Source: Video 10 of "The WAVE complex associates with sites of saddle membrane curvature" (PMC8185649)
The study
The authors use high-resolution live imaging in several cell types to ask how the WAVE complex, a regulator that stimulates actin nucleation through the Arp2/3 complex, is organised at the plasma membrane and how it contributes to cell shape.

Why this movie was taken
To probe roles of the WAVE complex apart from its link to Arp2/3, the authors edited the endogenous WAVE2 gene in human HEK-293T cells by CRISPR/Cas9, so that the protein lacks its C-terminal VCA region, which interacts with Arp2/3, and carries a split-GFP tag (WAVE2ΔVCA). The cells are stimulated with 300 nM PMA; when it was added relative to the first frame is not stated. Single panel, greyscale: brighter means more tagged WAVE2ΔVCA near the coverslip, as TIRF excites only a thin layer at the cell's lower surface. One frame every 30 s, printed clock 0 to 570 s, 20 frames. Scale bar 10 µm. Full-length tagged WAVE2 cells, the comparison, are not in this movie.

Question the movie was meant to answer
Where in the cell is WAVE2 found when it lacks the VCA region, and how do its distribution and the cell outlines behave over time under PMA?

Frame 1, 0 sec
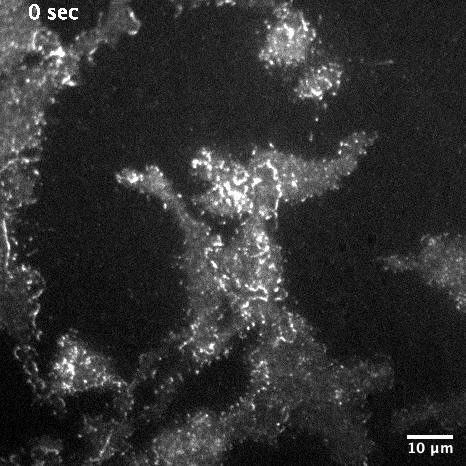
The WAVE complex sits at the plasma membrane of these HEK-293T cells as a link between signalling and actin. From other work, it is a five-subunit assembly, normally autoinhibited. Active Rac and acidic lipids recruit and open it, freeing WAVE's VCA tail to bring actin monomers to Arp2/3 and nucleate the branched networks that push out lamellipodia. Here the endogenous WAVE2 lacks that tail, so it should still assemble and read membrane signals but cannot itself switch on Arp2/3. PMA activates protein kinase C and, probably through it, Rac, so the experiment asks where recruitment goes, and what cell edges do, when that output is cut.

WAVE2ΔVCA is already concentrated at the membrane in this first frame, so the VCA region is not required for clustering there. It forms puncta and short, curved ribbons over a dimmer, diffuse pool. Some stud the free edges and the tips of extensions; others lie well inside the cell group, including longer continuous lines that probably mark cell–cell contacts or overlapping margins. Cells differ in enrichment, and no broad, continuously lined lamellipodium stands out. Whether this pattern precedes PMA or already reflects it cannot be told from one frame.

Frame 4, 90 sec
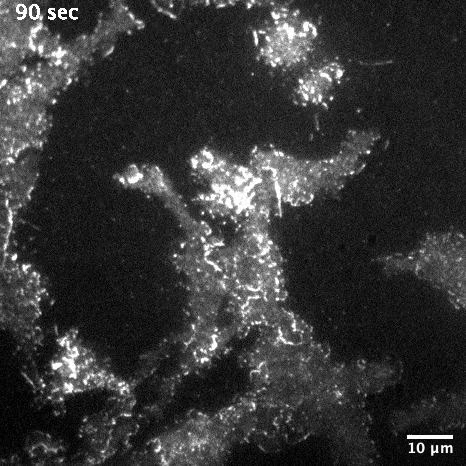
Cells across nearly the whole field are gathering more WAVE2ΔVCA into membrane clusters, which also reorganise within tens of seconds. The clustered signal rises by over a third in 90 s, most steeply in the first 30 s and more than the diffuse pool does. The bright cell at the lower left, the upper-left cells and the larger round cell gain most, and puncta in the central group merge into thicker patches and ribbons. In lung cancer cells PMA activates Rac through protein kinase Cε (PMC3288050); similar Rac activation could explain this recruitment, which would not need VCA, but closer membrane–coverslip contact would also brighten a TIRF signal.

Cell edges still move. Beside the bright contact-like line, which has straightened, a lobe of the upper cell bulges outward by about 1–2 µm. WAVE2ΔVCA lines its rim as a short arc at 60 s, then appears more punctate at 90 s. The lower cells also spread slightly into the gap beneath them, with curved clusters along that margin. So modest protrusion occurs where truncated WAVE2 gathers, perhaps powered by WAVE1 or WAVE3, other Arp2/3 activators or formins; position alone does not show that WAVE2ΔVCA causes it.

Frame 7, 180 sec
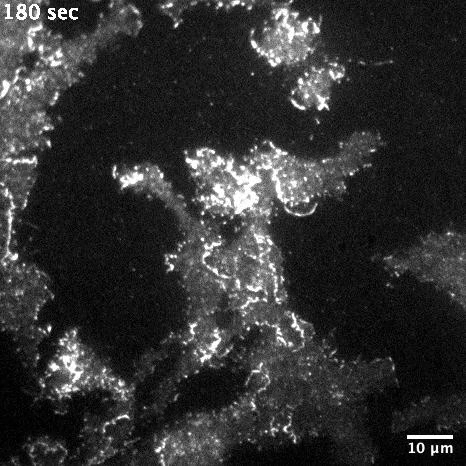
Truncated WAVE2 is now organising into continuous lines at advancing membrane, showing that linear assembly at a protruding tip does not require VCA. The lobe noted earlier makes the clearest case: its punctate rim becomes a smooth arc about 7 µm across, moving outward roughly 2–2.5 µm in 90 s. The membrane just behind the arc stays dim, so WAVE2ΔVCA travels with the tip, or is continually lost behind and recruited ahead, rather than marking the whole new sheet. This resembles a small lamellipodium, presumably pushed by actin from another nucleator.

The two round cells also gain rim arcs as their edges creep out, and a small lobe emerges from the left flank of the central group. Inside that group, clusters join into longer curved lines, probably overlapping margins or contacts. The straight contact-like line now curves toward the lobe's arc, so it may be that cell's own margin. Recruitment remains uneven: the bright patches persist, while some extensions stay sparsely dotted.

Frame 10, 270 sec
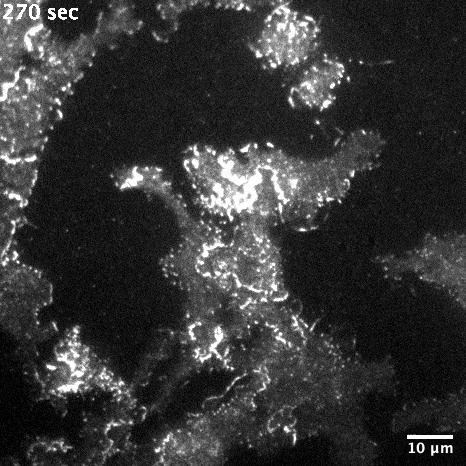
The tip line of WAVE2ΔVCA proves transient: it assembles, travels with the edge, then breaks up while the membrane still advances. The lobe followed earlier keeps moving about 1 µm every 30 s, roughly 3 µm in all, yet its arc is continuous at 210 s, incomplete by 240 s and reduced to short fragments at 270 s. Protrusion therefore outlasts a continuous line here. Falling local Rac activity, a changing tip shape or a tip lifting partly out of the TIRF layer could account for this; the frames cannot distinguish them.

New linear assembly starts elsewhere: a thin ribbon about 10 µm long lines the lower cells' margin as it spreads into the gap. On their outer flank a round lobe appears at 210 s, edged by a thin WAVE2ΔVCA arc, and widens to about 9 µm at 240 s, but only a fragment of rim is left at 270 s. It may be a bleb or an unattached ruffle that left the TIRF layer.

Within the central group, ribbons join into an outline around one cell. The line beside the lobe stays put and joins a neighbouring ribbon, so a contact or overlap again seems likelier than an advancing margin.

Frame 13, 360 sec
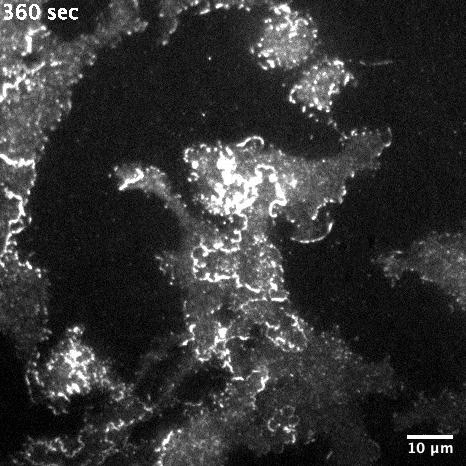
The truncated WAVE2 reassembles its tip line on the lobe followed earlier, so the loss at 270 s was a pause in organisation rather than its end. By 300 s the fragments have become a bright, smooth arc again. It then lengthens around the flank of the lobe as the edge advances about 2.5 µm in 90 s, leaving the membrane behind dim. This cycling suggests recruitment is continually renewed at the tip, probably by fluctuating Rac activity or membrane shape.

A second site shows how such a line arises. A notch beside the brightest cell fills with membrane by 300 s; scattered puncta there give way to a small hooked arc at 330 s, then a roughly 6 µm arc capping a new bulge at 360 s. The bulge's dim interior runs into the neighbouring cell that bears the lobe, so it probably belongs to that cell. The extended arm also gains a short tip arc as it creeps forward.

The ribbon in the gap breaks up as the lower cells fill part of it. Between cells, puncta join into winding continuous lines, probably contacts or overlapping margins, while the small left-flank lobe thins to a few puncta.

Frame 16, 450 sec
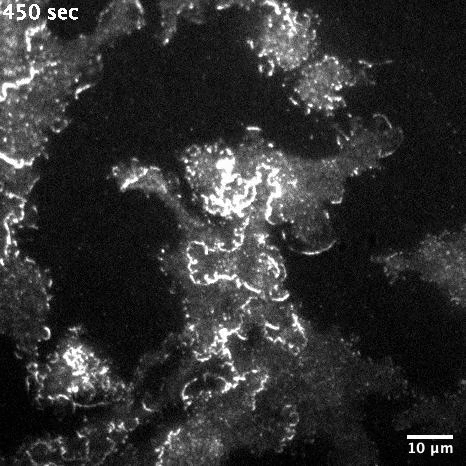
Several cells are now building arcs of WAVE2ΔVCA at small protrusions, so edge-linked assembly without VCA recurs in many places rather than being peculiar to one lobe. The new bulge beside the brightest cell shows how a line is lost: its arc widens to cap the whole rim by 390 s, then shortens to about 4 µm and finally to a 3 µm bar at the foremost tip, while that tip still moves out about 2 µm. The flanks lose the complex first, probably because Rac activity or the membrane shape that favours it narrows to the tip.

The older lobe keeps its arc, though it dims at 420 s, and advances another 2–3 µm. The extended arm rounds into lobes edged by thin arcs, and a line about 10 µm long forms beneath the bright cell at the lower left.

Inside the central group, the outline around one cell becomes more continuous and its end creeps only about 1 µm, as a contact or overlap might; the contact-like line beside the lobe curls into a loop at its free end, then straightens. Lower in the group an arc now curves over the gap. The area under it, as dark as bare coverslip at 390 s, has begun to brighten, so the arc probably caps thin membrane spreading in.

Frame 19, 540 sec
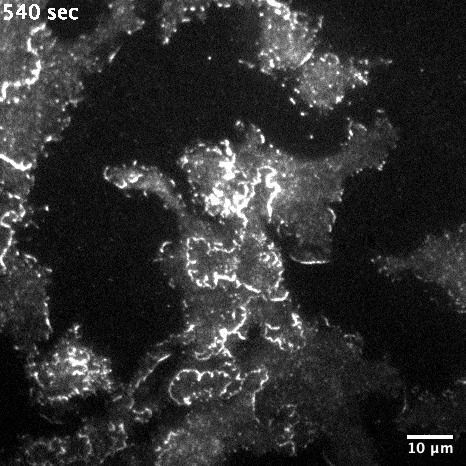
Line assembly and membrane advance are still loosely coupled, with neighbouring sites now behaving differently. The long-followed lobe keeps its tip arc and advances about 2 µm, but the arc flattens and shortens while a small hook on its flank at 480 s grows into a separate arc about 5 µm long by 510 s. WAVE2ΔVCA probably redistributes as the lobe squares off. On the bulge beside the brightest cell, by contrast, the tip bar shrinks at 480 s and is down to a punctum by 510 s, while the tip creeps out less than 1 µm and then stops. The extended arm also loses its thin arcs and draws back by about 1.5 µm. Falling Rac activity could end both recruitment and protrusion there.

Lower in the central group, the membrane under the arc reaches TIRF brightness by 480 s, filling what was gap. The arc, at first two joined curves, becomes a scalloped, closed outline that expands by about 3 µm on one side, as the edge of a sheet spreading perhaps beneath a neighbour would.

In the upper-left cells, separate ribbons join into one long line, while the left-flank lobe regains a small hooked arc.

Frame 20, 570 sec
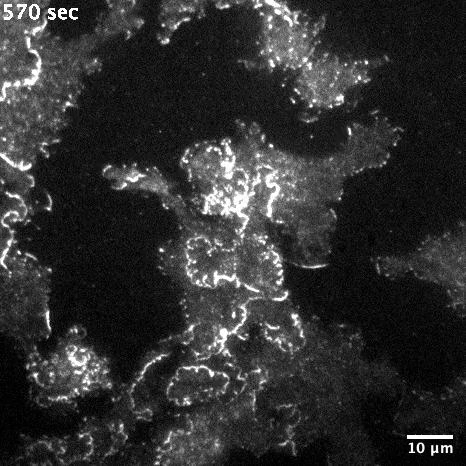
The cells end the movie still making, moving and losing linear WAVE2ΔVCA assemblies, so removing VCA has not abolished this behaviour by 570 s. The long-followed lobe advances about another 1 µm behind its tip arc, while the separate flank arc dims and shortens; recruitment again narrows to the foremost membrane. Just outside the margin of the upper-left cells, a single punctum gives way within 30 s to a smooth arc 4–5 µm long, probably capping a new, thin protrusion, whereas the central group's left-flank lobe sees its hooked arc collapse to a few puncta.

Lower in the central group, the scalloped outline closes into a smoother oval and its upper rim creeps out about 1 µm. Just beside it, separate segments join into a line about 15 µm long. The upper outlines barely move, though one margin has become more punctate.

Thus membrane targeting and edge-linked assembly persist without VCA. Whether WAVE2ΔVCA helps drive protrusion, or supports it as well as full-length WAVE2, this movie alone cannot tell.

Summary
The WAVE complex converts Rac and lipid signals at the membrane into Arp2/3-driven actin branching through its VCA tail. Without that tail, WAVE2ΔVCA still reached the membrane in these cells: at 0 s it formed puncta and short ribbons at edges and within the cell group. Clustered signal rose across nearly the whole field, by over a third at 90 s, and levelled off by about 360 s. By 180 s a smooth arc led an expanding lobe. The arc fragmented at 270 s while the lobe kept advancing, reformed by 300 s and was still at the tip at 570 s, about 11 µm beyond its 180 s position. Other protrusions built and lost arcs, notably a bulge beside the brightest cell from 330 to 510 s. Between cells, puncta joined into long, winding, slow-moving lines, probably contacts or overlapping margins. Lower in the group, membrane filled a gap between 420 and 480 s under an arc that became a closed oval. Actin was not imaged, so what drives these protrusions is unknown; WAVE1, WAVE3, other Arp2/3 activators or formins are candidates. Melanoma cells lacking the whole WAVE complex can still make lamellipodia-like structures through Cdc42, N-WASP and Arp2/3 (PMC9511706).

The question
The movie answers the descriptive question clearly for these cells. WAVE2ΔVCA sits at the membrane as puncta, ribbons and edge arcs (0, 180 s), moves with advancing tips (180, 360, 450, 570 s), and forms long lines inside the group (360–570 s). Outlines change locally: lobes extend, some stall or draw back, and contact-like lines move little.

It answers only partly what PMA and VCA contribute. The early rise in clustering fits a PMA response, but the time of PMA addition is unstated, closer coverslip contact could add to it, and there is no full-length or unstimulated comparison. The movie shows that VCA is dispensable for linear assembly at edges, but not whether the truncated complex drives protrusion or whether its amount, speed or lifetime is normal.

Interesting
1. The lobe's arc broke up by 270 s while its edge advanced, then reformed by 300 s. A continuous line may not be needed for short-term protrusion, although dim or scattered complex, or complex lifted out of the TIRF layer, could remain. Confidence is moderate, from one lobe. Faster imaging with actin and Rac reporters, plus acute WAVE2 removal, would test this.

2. On the bulge beside the brightest cell, the arc shrank from the flanks to the tip (390–450 s) and was gone by 510 s, when outgrowth, already slowing, stopped. Curvature or narrowing Rac activity could set its extent. The sequence is clear; the cause is a guess. Imposing curvature on nanopatterned substrates and imaging a Rac sensor could separate them.

3. Puncta inside the group matured into persistent lines, whereas free-edge arcs came and went. One outline's end crept outward about 4 µm between 210 and 450 s, then held. In MDCK cells, full-length WAVE2 marks dynamic lamellipodia-like folds at adherens junctions (PMC10173786). Contacts may stabilise the complex without VCA, but overlapping margins could look similar, and the lower oval shows that some inner lines are advancing edges. Confidence is low to moderate. Cadherin and membrane labels, photobleaching recovery and calcium removal would help.

